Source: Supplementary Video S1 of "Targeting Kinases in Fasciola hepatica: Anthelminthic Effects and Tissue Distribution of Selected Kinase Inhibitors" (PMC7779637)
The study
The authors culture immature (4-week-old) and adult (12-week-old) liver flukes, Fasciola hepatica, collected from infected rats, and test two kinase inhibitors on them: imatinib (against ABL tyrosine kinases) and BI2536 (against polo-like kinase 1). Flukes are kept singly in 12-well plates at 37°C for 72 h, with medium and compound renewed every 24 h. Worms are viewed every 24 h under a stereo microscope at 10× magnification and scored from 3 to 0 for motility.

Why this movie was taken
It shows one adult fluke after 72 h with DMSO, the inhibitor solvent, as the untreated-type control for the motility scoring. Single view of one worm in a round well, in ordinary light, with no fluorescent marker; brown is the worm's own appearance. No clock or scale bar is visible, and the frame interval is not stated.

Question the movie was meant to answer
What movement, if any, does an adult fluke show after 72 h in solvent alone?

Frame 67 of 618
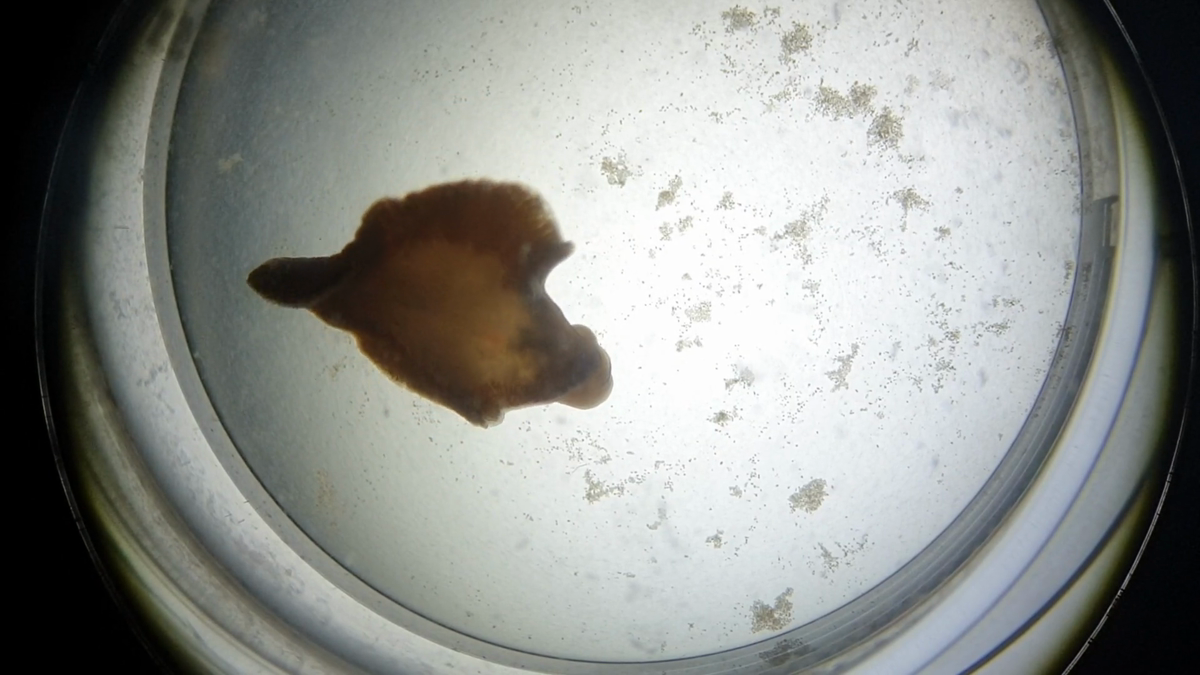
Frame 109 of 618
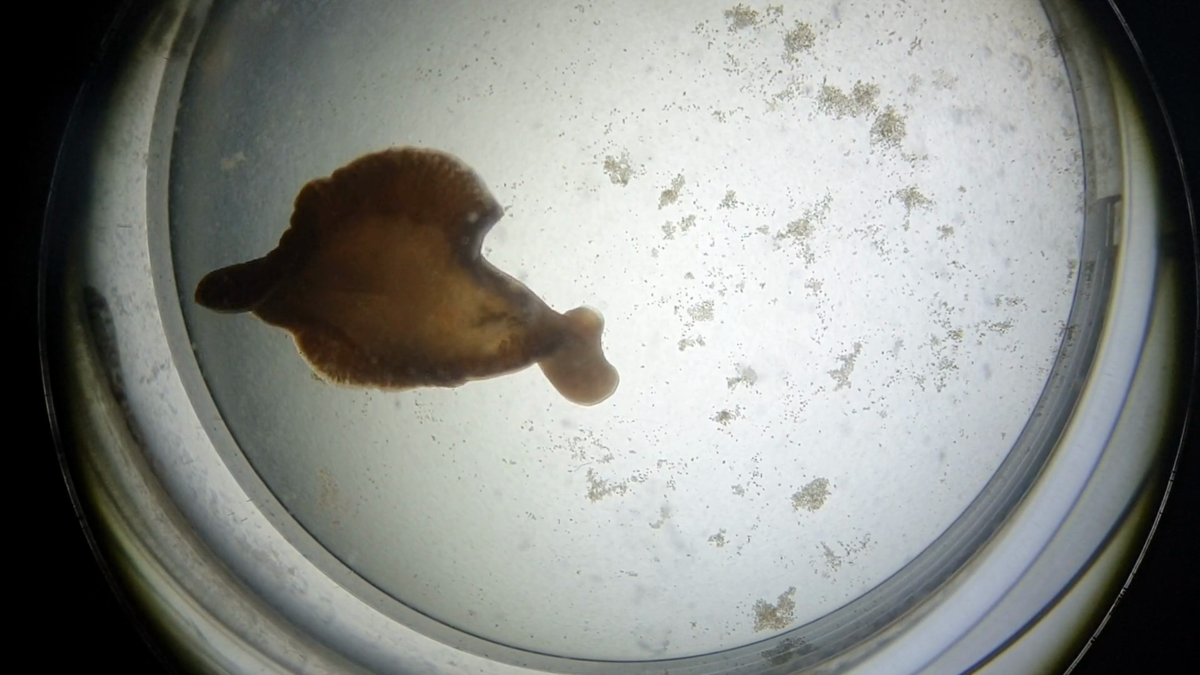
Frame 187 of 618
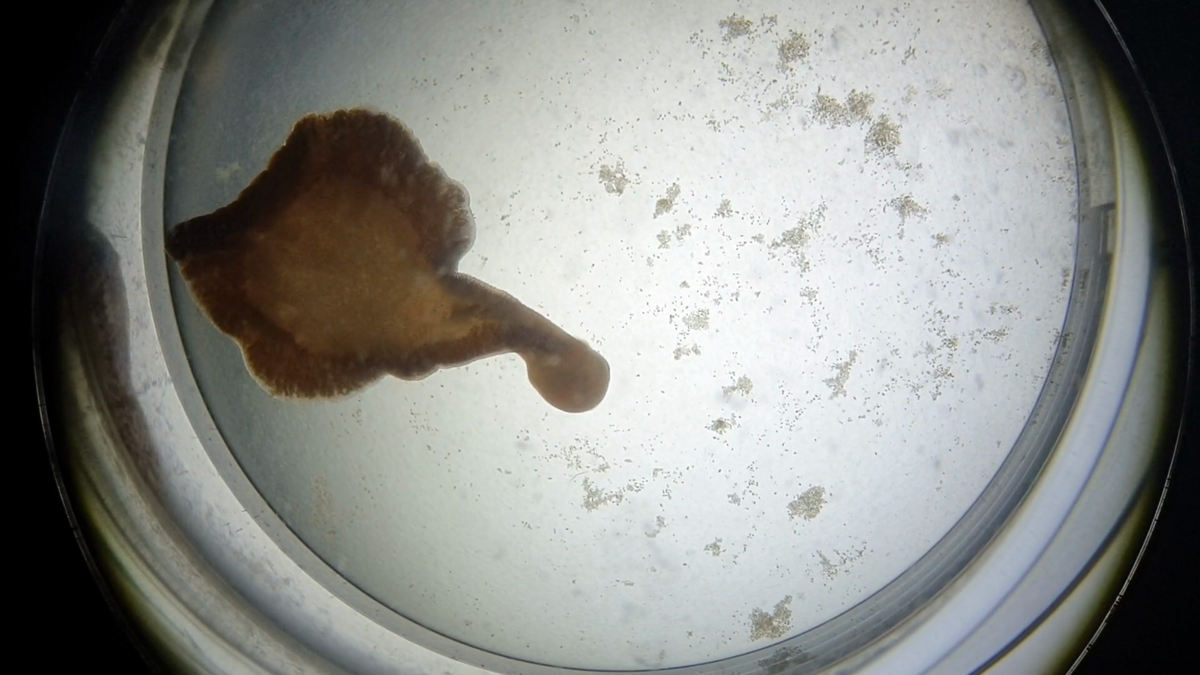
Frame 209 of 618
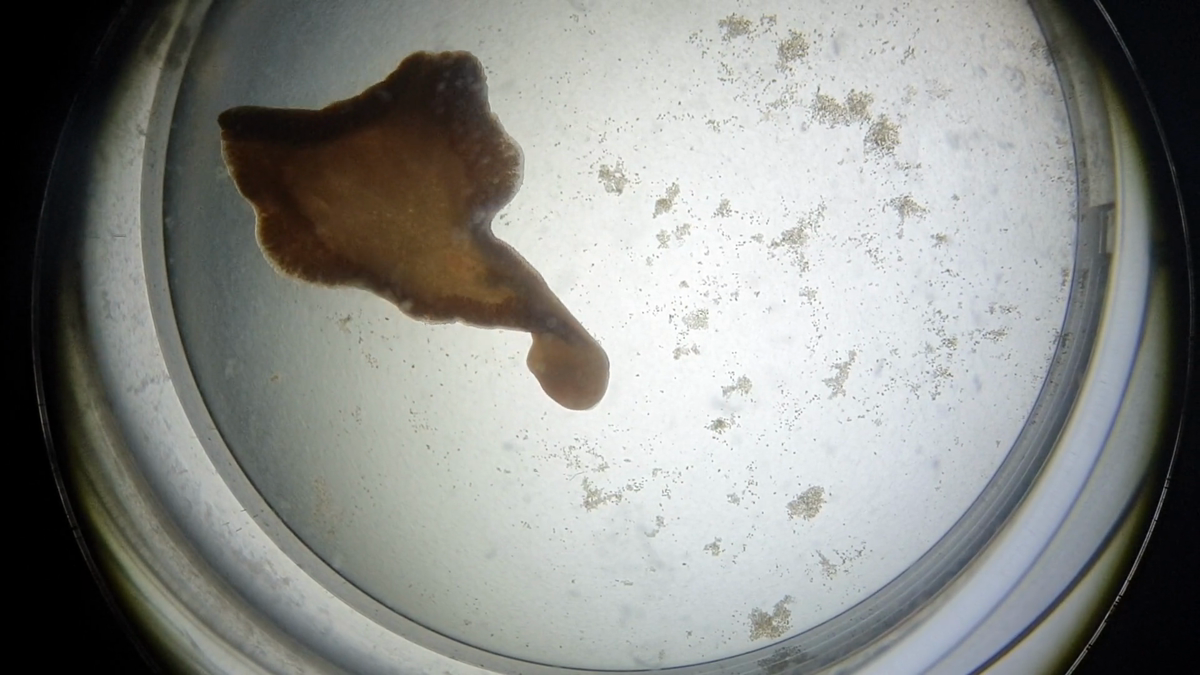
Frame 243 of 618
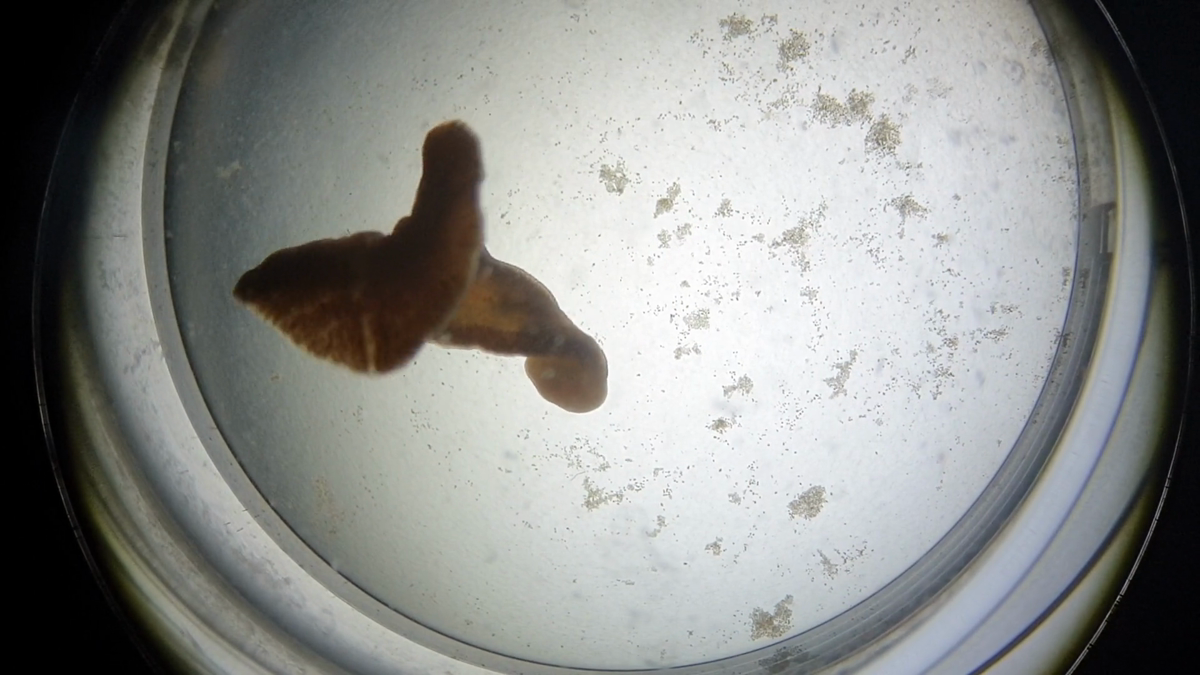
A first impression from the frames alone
The fluke may have turned over during the fold, so the opposite body face points up afterwards. Seen: judged by eye, before the fold (frames 1-53, 187) the dark spot lies slightly to the left of a line from the reddish spot or pale canal to the front knob, looking forward along the worm. After the fold (frames 423-537) it lies slightly to the right of the same line. In-plane swinging or bending cannot mirror a fixed internal layout, but turning over can. The hind body also leaves pointing one way and ends roughly a quarter turn away. Known: internal organs such as the ovary are offset to one side in this species, so handedness can be read. Inference: the crease may have rolled along nearly the whole body (255-269), inverting it. The notes treat the event as a fold and partial reopening only. The offset is small, and cone bending could bias it.

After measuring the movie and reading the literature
A liver fluke flips itself over in culture
In one event in one worm, an adult liver fluke kept for three days in solvent folded its hind end over its upper face, rolled the crease forward towards its head and ended up showing its opposite face, so the two halves of this control movie view opposite sides of the worm.

A flat worm that only bends or swings keeps the same handedness when seen from above; one that has turned over appears as its mirror image. The first reader suspected from two small spots that this control fluke turned over. I agree, for one event in one worm, although the spots are the weakest part of the proof.

Before the fold the dark spot lies 6-13 pixels to the viewer's left of the body line in 7 of 7 frames. Afterwards it lies to the right in 6 of 9 frames and within a pixel of the line on the left in 3. Bending could produce part of that. A small-patch comparison free to rotate even favoured rotation in 7 of 7 pairs, but it has no body axis.

The whole body gives a better test. I aligned early and late flat postures along the body axis and compared unmirrored with mirrored matches. With most of the body in the window the mirror won in 63 of 63 pairs; with smaller windows, 59 and 47 of 63. Same-side pairs never chose the mirror, 0 of 57, at any window size. In the aligned pictures the bulging side, notched side and dark spot exchange sides. These are two postures of one worm, so the counts show consistency, not repetition.

The movie shows how it happens. The rear margin lifts and slides over the upper face as a pale rim. The rear sheet covers the forebody and hides the translucent head, exposing its former underside. When the head reappears, that face runs on to the dark spot and head. Flow tracking supports this for the upper lobe; four of seven points were lost in the fast step, so the lower margin was followed by eye.

At frames 259-263 the whole field shifts slightly and debris blurs, probably because someone refocused. I therefore do not use the sharper organs seen later. Refocusing cannot mirror a body, and the fold was well advanced before it, with debris still.

Both observation and interpretation stand, at about 92% for the inversion. Untested: whether the worm alone drove it, whether a sucker held the head, which face is ventral, and how long it took. The nearly still worm in Video 2 does not turn in the frames viewed, and there is no second control.

The source paper calls this motility normal and describes no turning in what I read. Turning over is unsurprising for a flatworm. The practical point is modest: the movie's two halves show opposite faces and should not be compared as one view.

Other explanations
1. Fold and reopening on the same face with an in-plane swing (about 5%). For: 7 of 7 free small-patch registrations. Against: 63 of 63 whole-body pairs with clean controls; former underside runs on to the head.
2. Cone bending or contraction carries the dark spot across the midline with no turn (about 3%). It may explain why the post-fold offset wanders from -0.6 to +9.8 px; it does not explain the exchanged body sides or the fold.
3. Focus or light change. Real: debris texture falls from 0.0245 to 0.0171 at 263-267 with a field-wide shift. It can explain sharper organ edges, but not a mirror image.
4. Passive inversion by a jolt, flow or operator (a rival for the cause, not for the inversion; about 10%). An operator probably touched the focus at 259-263, but the fold was well advanced by 253, debris shifts before that are 1 px or less, and no tool is seen in frames viewed. Flow of the medium was not measured.
5. Mirrored or spliced video: rejected; the well and debris pattern keep their layout.

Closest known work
Nearest: PMC4571110 (opened, passages), trematode muscle: the region in front of the ventral sucker does leech-like crawling and the hind region is usually described as faintly contractile. Same: relates body regions of flukes to movement. Differs: muscle layout, no turning described in the passages. New here: a hind body that folds over and leads an inversion, once.
PMC11614084 (opened, passages): adult Fasciola hepatica in culture scored 3-0 for motility; no turning described.
PMC10385850 (opened, passages): adult flukes scored for pulses of body and head; no turning described.
PMC4584266 (opened, passages): ovary lies on one side of the uterus; supports reading handedness, no behaviour.
PMC7779637: source paper, opened. That flatworms can right themselves is general knowledge; my searches returned no paper describing it to cite.

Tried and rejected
Free small-patch registration: rotation 0.59-0.68 vs mirror 0.41-0.65, against my reading in 7 of 7; given less weight because it lacks the body axis and depends on a spot whose shape changed. Spot sharpness and crispness of gland edges: dropped, confounded by focus. Whole-worm texture: overlapping, uninformative. Spot tracking failed after about frame 45; later early-side frames dropped. White dots on margins: probably glints or particles, not used. First flow run returned nothing. My first statement that debris stays in place was wrong after 259 and is corrected.

